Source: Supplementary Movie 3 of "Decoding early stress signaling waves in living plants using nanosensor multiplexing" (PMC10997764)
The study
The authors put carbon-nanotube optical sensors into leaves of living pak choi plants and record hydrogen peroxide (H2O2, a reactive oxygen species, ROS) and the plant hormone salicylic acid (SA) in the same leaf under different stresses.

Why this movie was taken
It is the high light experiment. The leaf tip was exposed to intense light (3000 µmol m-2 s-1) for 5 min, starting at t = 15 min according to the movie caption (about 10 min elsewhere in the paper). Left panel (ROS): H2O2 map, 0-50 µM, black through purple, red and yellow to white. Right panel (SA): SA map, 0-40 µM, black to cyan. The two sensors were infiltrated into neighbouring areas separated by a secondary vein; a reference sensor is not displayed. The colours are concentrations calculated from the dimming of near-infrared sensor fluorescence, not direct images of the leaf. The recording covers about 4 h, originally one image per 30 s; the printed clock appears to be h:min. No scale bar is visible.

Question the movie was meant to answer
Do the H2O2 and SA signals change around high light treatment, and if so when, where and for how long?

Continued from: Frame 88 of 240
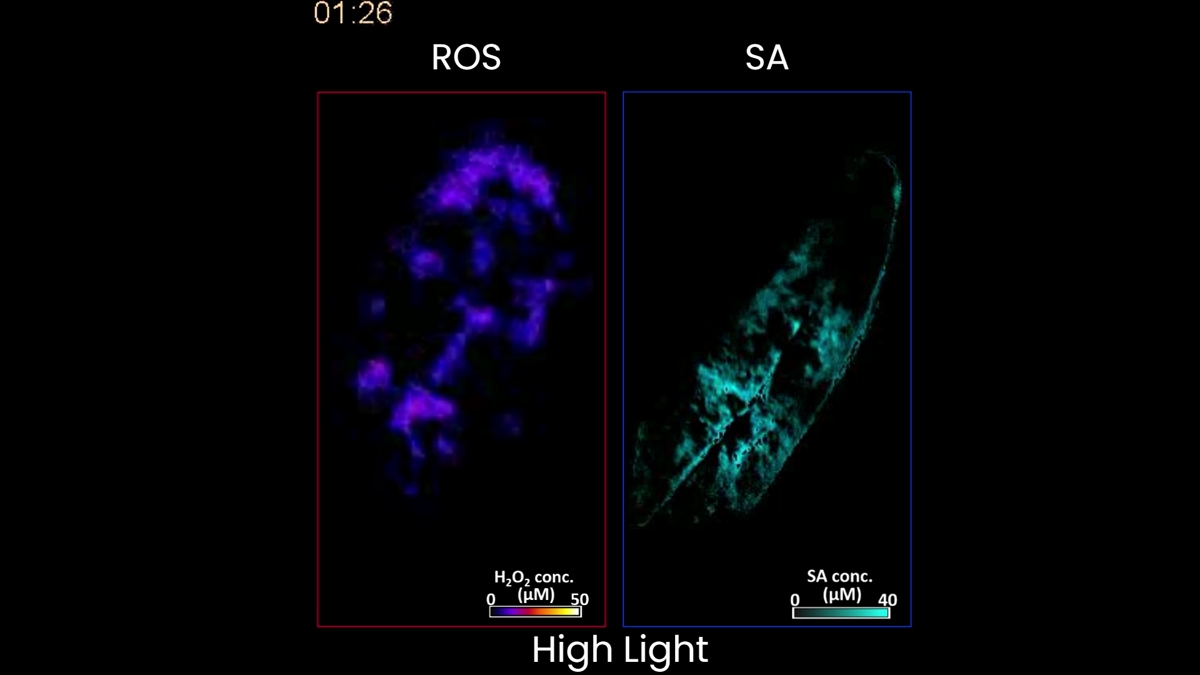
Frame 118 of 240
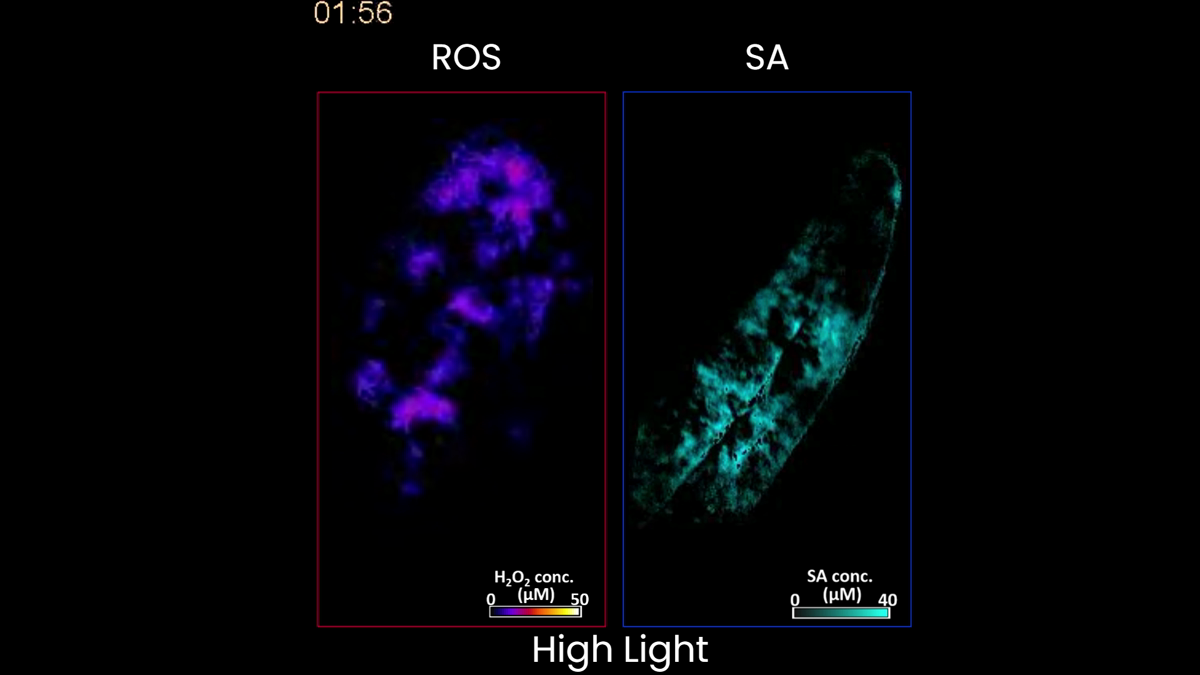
The leaf enters a slower phase in which SA keeps accumulating and H2O2 makes a small, local comeback long after the light. SA changes modestly until about 1:41, then strengthens and spreads until about 1:49, filling lamina on both sides of the vein, the patch near the margin and faint tissue toward both ends of the leaf, before holding level to 1:56. Such a gain fits continued synthesis outpacing conjugation to glucosides and other turnover.

H2O2 drifts slightly down until about 1:41, then rises from about 1:44. The inner part of the arched band climbs from about 6 to 13 µM and gains small cores near 15 µM by 1:56, about 96 minutes after the stated end of the light, and the central patch more than doubles, to about 11 µM. The opposite cluster gains a little, while a small outer patch beside it stays level.

SA can inhibit catalase and promote ROS production in other plants, so feedback is a plausible guess. Both molecules turn upward within the same few minutes, however, and their minute-to-minute changes run closely together, so some shared dimming probably contributes; the much larger gain in two places is the part most likely to be real.

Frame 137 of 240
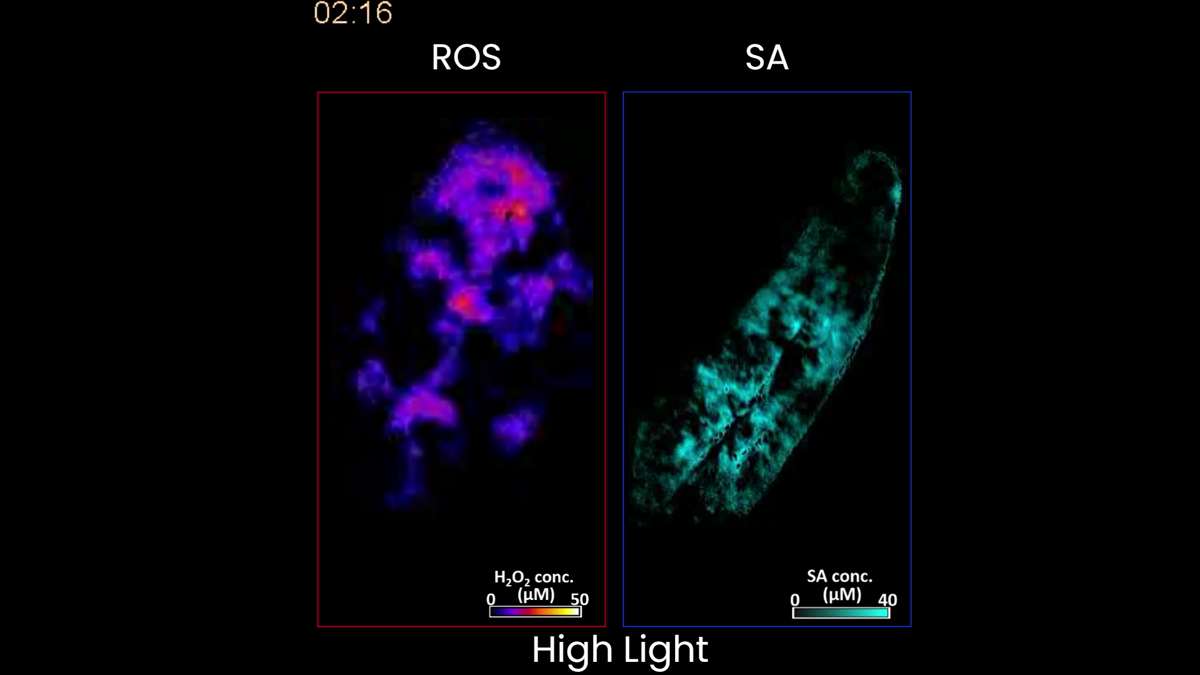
The mesophyll is now in a second, slower phase of H2O2 accumulation, reaching 116 minutes after the stated end of the light. The inner part of the arched band rises first, and reaches roughly 25 µM by 2:10 before easing slightly. The band also extends inward. The central patch gains a little by 2:00 and climbs again after 2:10 to about 20 µM, and an isolated patch grows from about 2:00, while the opposite cluster, hottest in the first phase, changes little.

Staggered timing again points to local production exceeding scavenging rather than uniform sensor drift, though uneven sensor loading could shape the pattern. With the pulse long over, continuing photodamage, NADPH oxidases or apoplastic peroxidases are possible sources.

SA also keeps rising, by about a quarter on average and from about 22 to 24 µM in its brightest tissue, as lamina fills in toward the tip, around the vein and near the margin. Synthesis probably still exceeds turnover. Shared dimming could account for a µM or two of the H2O2 gain, but not for 10 µM in one part of the band. SA rising first remains compatible with feedback onto H2O2.

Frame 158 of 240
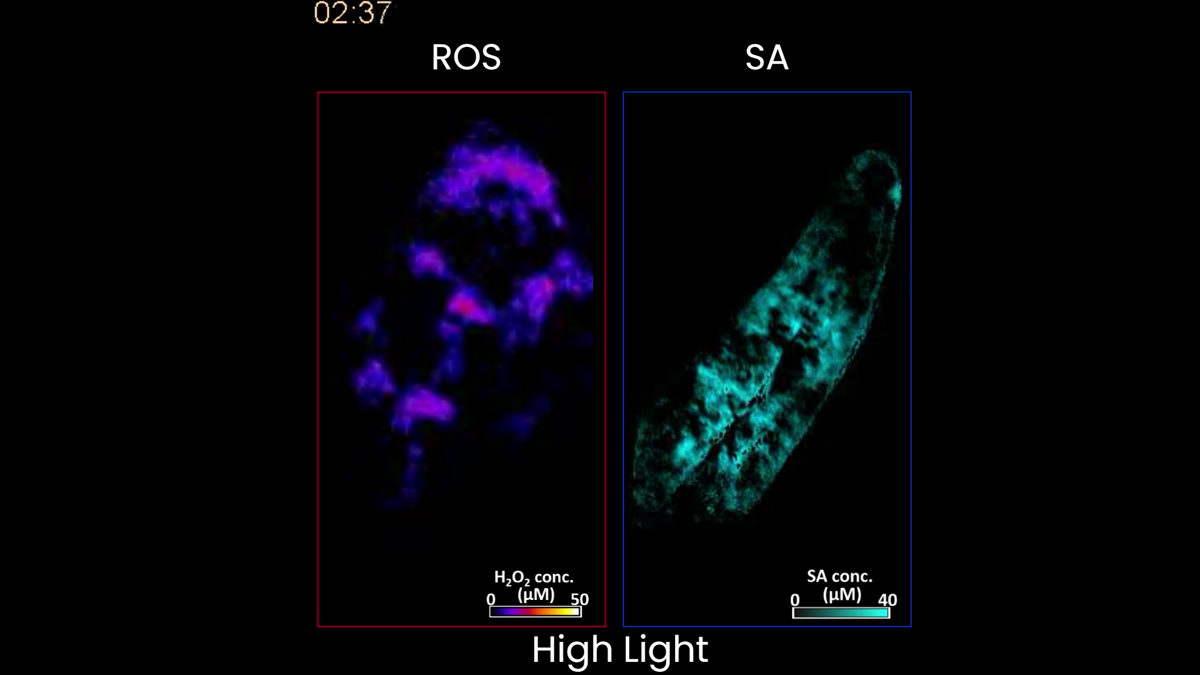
The second H2O2 phase peaks at different times across the mesophyll, then gives way to net removal, 116 to 137 minutes after the stated end of the light. The arched band's inner core fades from about 21 to 15 µM by 2:19, just as the central patch and its neighbour climb, reaching about 25 µM around 2:22 to 2:25. Both then fall, the neighbour most sharply by 2:29, when the weak tissue linking them to the band also drops out; the isolated patch dwindles later. The band's outer arc and the opposite cluster hold on, so production probably persists there while scavenging wins elsewhere. The shifting peaks could be a slow relay or independent local bursts, since no continuous front is visible.

SA creeps up by less than a tenth, with slight filling toward the tip, so synthesis probably still slightly exceeds turnover. Falling H2O2 under rising SA cannot come from a shared change in brightness, and it weakens the feedback idea: sustained SA alone does not keep H2O2 high, although it could still have helped trigger the rise.

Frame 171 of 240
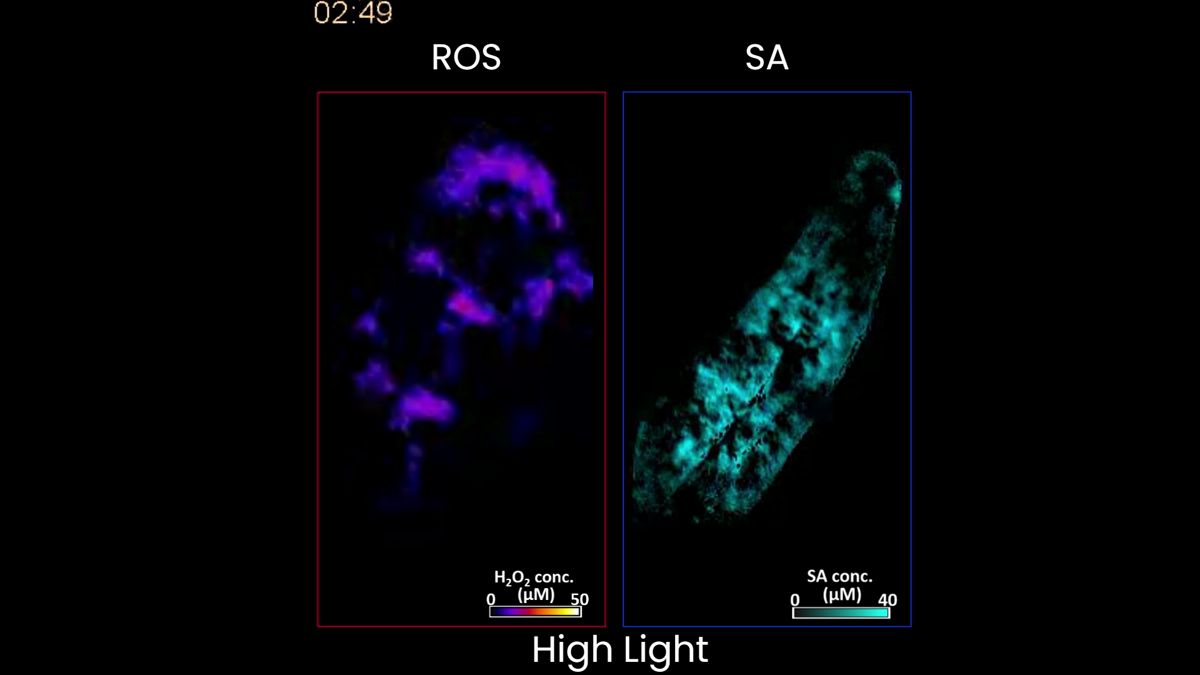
The mesophyll holds a low, patchy H2O2 level for most of this interval, 137 to 149 minutes after the stated end of the light, so removal has slowed and production and scavenging are probably close to balance. The central patch keeps a core near 15 µM, suggesting that a small local source remains active.

The clearest change is shared by both molecules. From 2:43 to 2:47 weak H2O2 tissue and the arched band gain about 1 µM while SA gains about 2 to 3 µM across almost all of the lamina, a rise of about a quarter in four minutes. By 2:49 both fall back to their 2:43 levels, so the band's outer fringe and weakly signalling tissue drop out and SA dims toward the leaf base and margin. Scavenging could clear weak H2O2 tissue, but SA synthesis and conjugation should not rise and reverse in step with it. A passing change in sensor brightness or in the reference reading, like the jumps at 0:41 and 1:11, is the stronger explanation.

Underneath, SA is only slightly higher than at 2:37, so this small dip is not evidence that its turnover has overtaken synthesis.

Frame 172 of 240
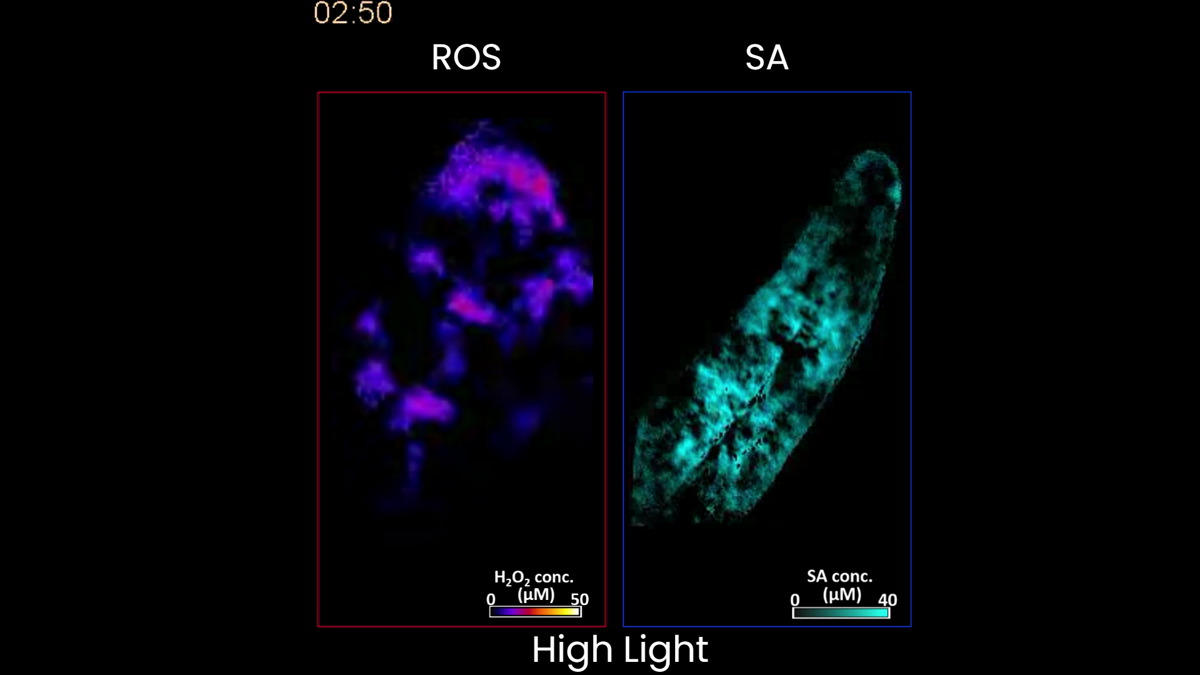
The leaf's H2O2 and SA readings both rebound within about a minute, 150 minutes after the stated end of the light, which probably says more about sensor brightness than about metabolism. H2O2 gains about 2 µM in the places that had just faded: the arched band regains its outer fringe and small cores near 17 µM along one flank, and weak tissue below the central patch reappears. SA recovers by about 3 µM at almost every level, including the leaf base, margin and tip.

Mesophyll can change H2O2 this fast, but SA synthesis and conjugation are unlikely to reverse direction within minutes in step with it. The rebound restores the raised readings of 2:47, not those of 2:43, so a shift that began at 2:44 and was briefly interrupted fits better than metabolism or a simple dip. The central patch and the opposite cluster barely change while the band's flank gains about 4 µM, so some local H2O2 production there could still add to the rebound.

Underneath, SA probably continues its slow rise and H2O2 sits near its low balance.

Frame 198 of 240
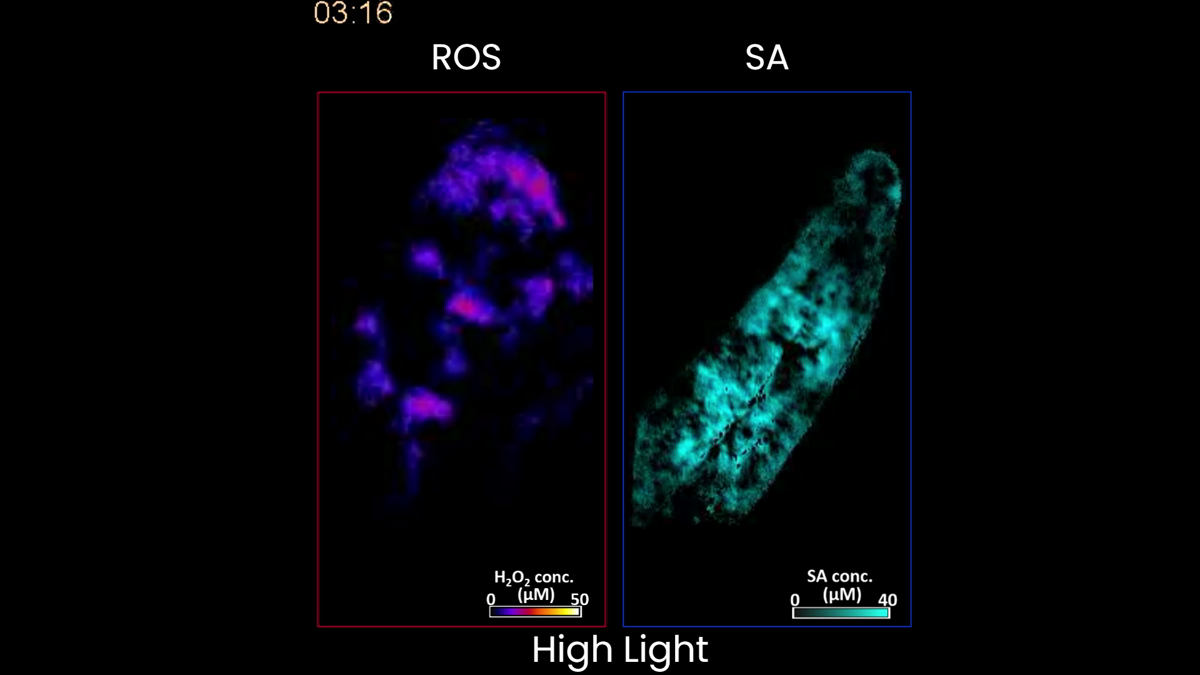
The mesophyll is slowly clearing H2O2 from its weaker tissue while a few sites stay near 15 µM, 150 to 176 minutes after the stated end of the light. The tissue linking the patches thins, the isolated patch fades close to the display floor, and the patches at the outer edges shrink. The central patch and the arched band's flank keep their cores. Breakdown alone should lower the cores too, so they probably still have local production, perhaps from lasting photodamage or oxidases. Incomplete sensor reversal could also leave such residues, and a small drop is easiest to see where the signal is already near the floor.

SA rises by about a tenth over the same time, in the lamina beside the vein and toward both leaf ends, so synthesis probably still exceeds turnover. Opposite trends in the two molecules mean that a shared gain in sensor brightness cannot explain the H2O2 decline. High SA still does not prevent H2O2 clearance.

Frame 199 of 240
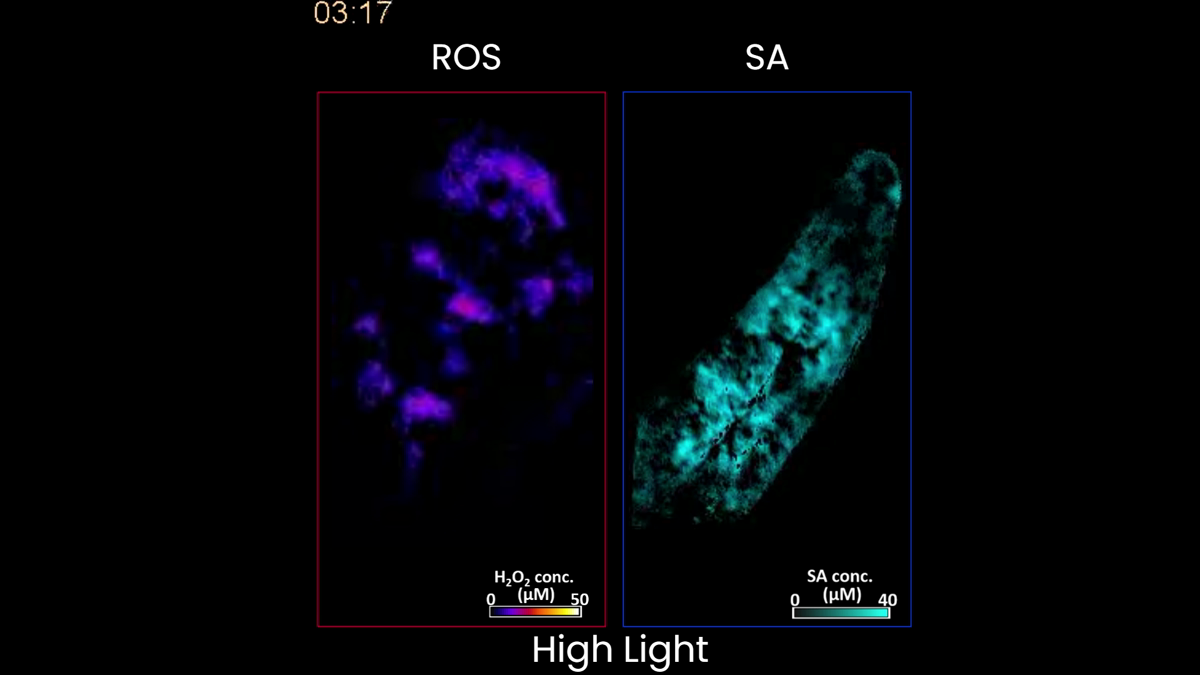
The leaf's H2O2 and SA readings both dip within about a minute, 177 minutes after the stated end of the light, so this is more likely a small gain in sensor brightness than a sudden change in metabolism. In the H2O2 area, the arched band loses its outer fringe and the cores along its flank soften, while weak tissue between patches drops toward the display floor. The central patch keeps a core near 15 µM. SA falls by about 2 µM at every level at the same time, its strongest lamina as much as the tip, margin and base, where the loss merely shows more.

Catalase and peroxidases could clear H2O2 this quickly, but SA conjugation or export should not lower SA in step with it, nor by one fixed amount in strong and weak tissue alike. The pattern resembles the paired dip at 2:49, which reversed by 2:50. Some real H2O2 loss in the band may be hidden underneath, continuing the slow clearance before it. SA probably has not changed course; a rebound would strengthen the brightness explanation.

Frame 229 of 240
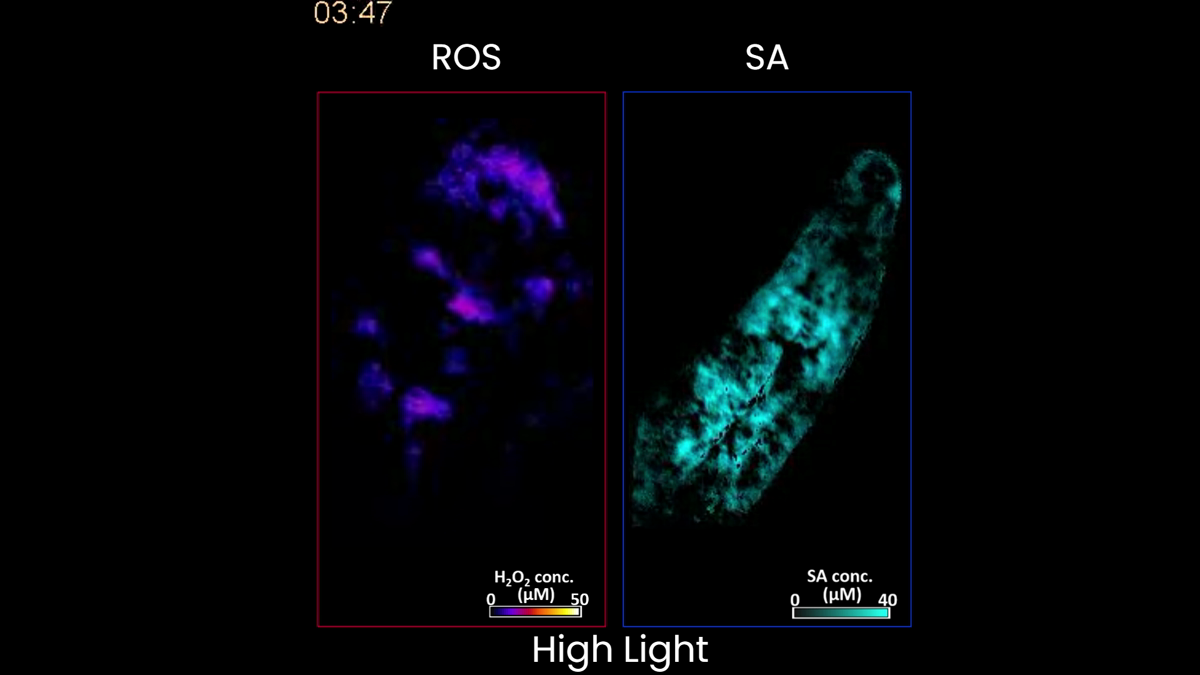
The mesophyll's H2O2 ends this interval lower than it began, 177 to 207 minutes after the stated end of the light, but most of the drop comes in one step shared with SA. By 3:22 the arched band recovers a core near 16 µM and SA fills back in toward the tip and margin, reaching its highest reading around 3:20, so the rebound supports a brightness shift as the cause of the paired dip at 3:17. Both then ease, and between 3:28 and 3:31 H2O2 falls by about 1 µM and SA by about 1.5 µM, by similar amounts in strong and weak tissue. The band's core softens, the outer patches shrink and weak tissue below the central patch fades in that step, and SA thins toward the tip and margin.

After 3:31 neither trends down further, apart from a brief joint rise at 3:41. H2O2 removal is therefore probably close to balance with production. The central patch dims only a little, so a small local source probably persists there, although incomplete sensor reversal would look similar.

A lasting gain in sensor brightness explains the step better than SA conjugation or export suddenly overtaking synthesis. SA still far outlasts the main H2O2 rise.

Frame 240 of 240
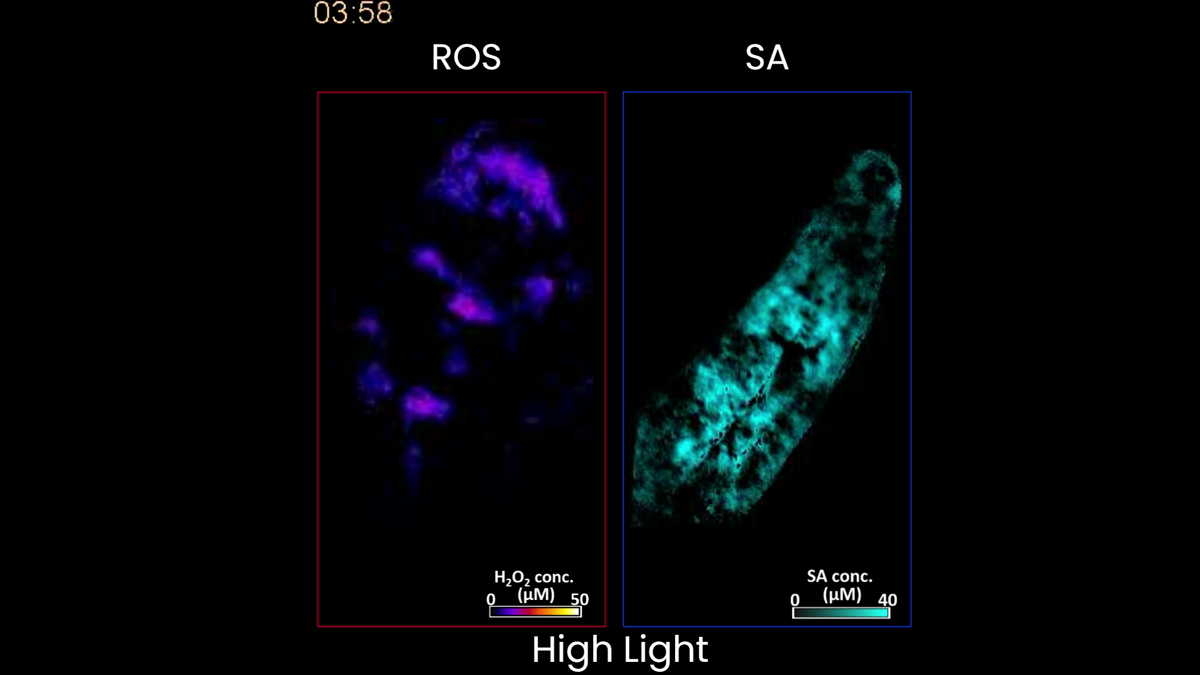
The leaf ends close to a steady state, with little change in either molecule from 207 to 218 minutes after the stated end of the light. The central patch and the arched band stay mostly below 15 µM H2O2, with changes no larger than flicker, so the slow clearance has levelled off. Weak continuing production matched by scavenging would do this, as would incomplete sensor reversal.

SA holds beside the vein and recovers slightly toward the tip, so turnover has not visibly overtaken synthesis.

Overall, H2O2 rises around the treatment, is largely cleared within an hour, and returns in a smaller, local second phase. SA's most credible rise is gradual, from about 1:00, runs through the second H2O2 phase and has levelled off by the end. That order fits early ROS promoting later SA synthesis, but SA's pre-light signal, the repeated shared steps and the lack of an untreated leaf here leave causation unproven. Because SA never falls back toward its start, lasting accumulation cannot be fully separated from sensor drift, although unstressed pak choi leaves with the same kinds of sensor showed no significant change over 2 h in other work (PMC13725256).

